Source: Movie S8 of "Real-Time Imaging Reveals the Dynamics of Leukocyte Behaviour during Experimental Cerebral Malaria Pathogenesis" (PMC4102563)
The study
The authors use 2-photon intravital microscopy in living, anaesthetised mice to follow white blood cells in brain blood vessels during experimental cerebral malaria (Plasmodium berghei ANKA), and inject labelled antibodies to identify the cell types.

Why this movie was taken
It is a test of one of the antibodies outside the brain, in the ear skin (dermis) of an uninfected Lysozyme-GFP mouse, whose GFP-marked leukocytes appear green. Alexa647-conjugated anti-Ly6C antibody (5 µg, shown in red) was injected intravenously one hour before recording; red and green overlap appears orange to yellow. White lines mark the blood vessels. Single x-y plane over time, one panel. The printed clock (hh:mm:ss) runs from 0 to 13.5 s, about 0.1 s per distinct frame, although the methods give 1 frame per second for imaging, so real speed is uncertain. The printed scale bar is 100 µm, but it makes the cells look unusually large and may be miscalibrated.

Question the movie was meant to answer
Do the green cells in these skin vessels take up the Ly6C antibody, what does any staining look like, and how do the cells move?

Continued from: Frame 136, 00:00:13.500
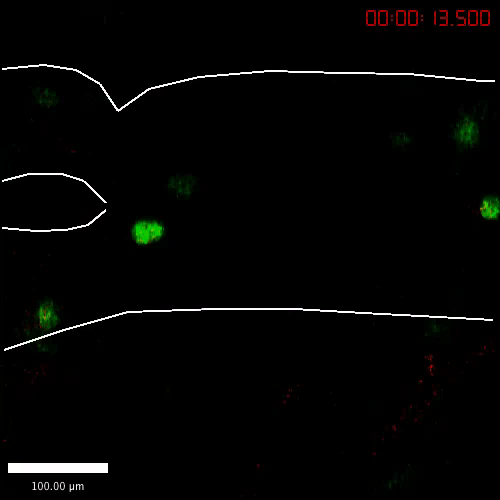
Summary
The dermal vessel, probably a venule, slows GFP-positive myeloid cells at its wall although the mouse is uninfected. Rolling in skin venules is known to depend largely on selectins, so these cells probably roll as bonds form and break against the flow. From 0 to 2.6 s a leader rolls out of the field. The Ly6C-patched cell behind it pauses, slips and re-brakes repeatedly, crossing about 12 diameters by 9.1 s. A Ly6C-rich cell enters through the lower branch at about 7.6 s, slips abruptly near 10.0 and 11.9 s, then slows and reaches the field edge at 13.5 s. A faint cell along the upper wall speeds up with the first of these slips, so a surge of flow probably contributed. Another labelled cell enters late.

Several leukocytes stay adherent throughout. The elongated cell shifts about a third of its length upstream by 1.1 s and returns by 3.1 s. It then stays anchored while a lobe extends and withdraws, mostly downstream, probably as actin-driven probing. Its dim neighbour creeps about 1.7 diameters. Neighbours moving so differently shows that adhesion, or depth in the vessel, is set largely cell by cell.

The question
The movie answers this partly. GFP-positive cells do carry Ly6C antibody, seen best at 0, 1.6 and 9.7 s. Staining is patchy and punctate, sometimes overlapping most of the cell or clustering upstream; one GFP-poor cell has a broken rim at 0 s. Labelled cells roll, creep or adhere, so visible label does not predict motion. In the companion isotype-control movie of skin vessels, GFP-positive rollers show almost no such signal, which supports specific labelling if display settings match.

Staining on single cells disappears and returns (3.1 to 5.9 s; 11.9 to 13.5 s), so positive and negative cells cannot be counted reliably. Surface binding cannot be separated from uptake, nor monocytes from neutrophils in this movie; the companion Ly6G movie labels skin rollers, so some are probably neutrophils. Absolute speeds remain uncertain. If the cells are about 10 µm across, the printed clock gives the main rollers roughly 10 to 30 µm/s, and 1 s per frame a tenth of that. Ear rolling in healthy mice has been measured at 57 µm/s (PMC7700516), closer to the printed clock.

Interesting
First, Ly6C often lies on the upstream side of rollers, with specks up to almost half a diameter behind (1.9, 6.7 and 9.7 s). The displacement does not grow with speed, which argues against readout lag, and the upper-branch ring is nearly centred on its GFP, so fixed channel misalignment explains only a small part. Trailing labelled membrane is the best guess, since rolling neutrophils are known to pull rear tethers (PMC4928115). Confidence is moderate for the trailing position and low for tethers. A membrane dye at higher resolution, plus selectin blockade, would test it.

Second, the elongated cell moves briefly against the flow, then changes its lobe while anchored, as its dim neighbour creeps downstream. This suggests crawling or probing without infection. Confidence is moderate for adhesion and low for active crawling. Fast z-stacks, integrin blockade and a monocyte reporter would help. Such shape changes look fast for the printed clock, although the rolling speeds suit it, so frame timing needs checking.

Third, the upper-branch Ly6C rim loses about nine-tenths of its signal by 3 s and nearly all by 13.5 s, while that cell's faint GFP is unchanged. The elongated cell loses about three-quarters of its Ly6C with little GFP loss, yet arriving cells are brightly labelled. Dye bleaching in cells that stay under the laser is likelier than focal drift for these two; shedding or internalisation is possible. Confidence is moderate. Resident and arriving cells therefore cannot be compared for antibody load. Varying laser dose and acid-stripping of surface antibody would separate these.

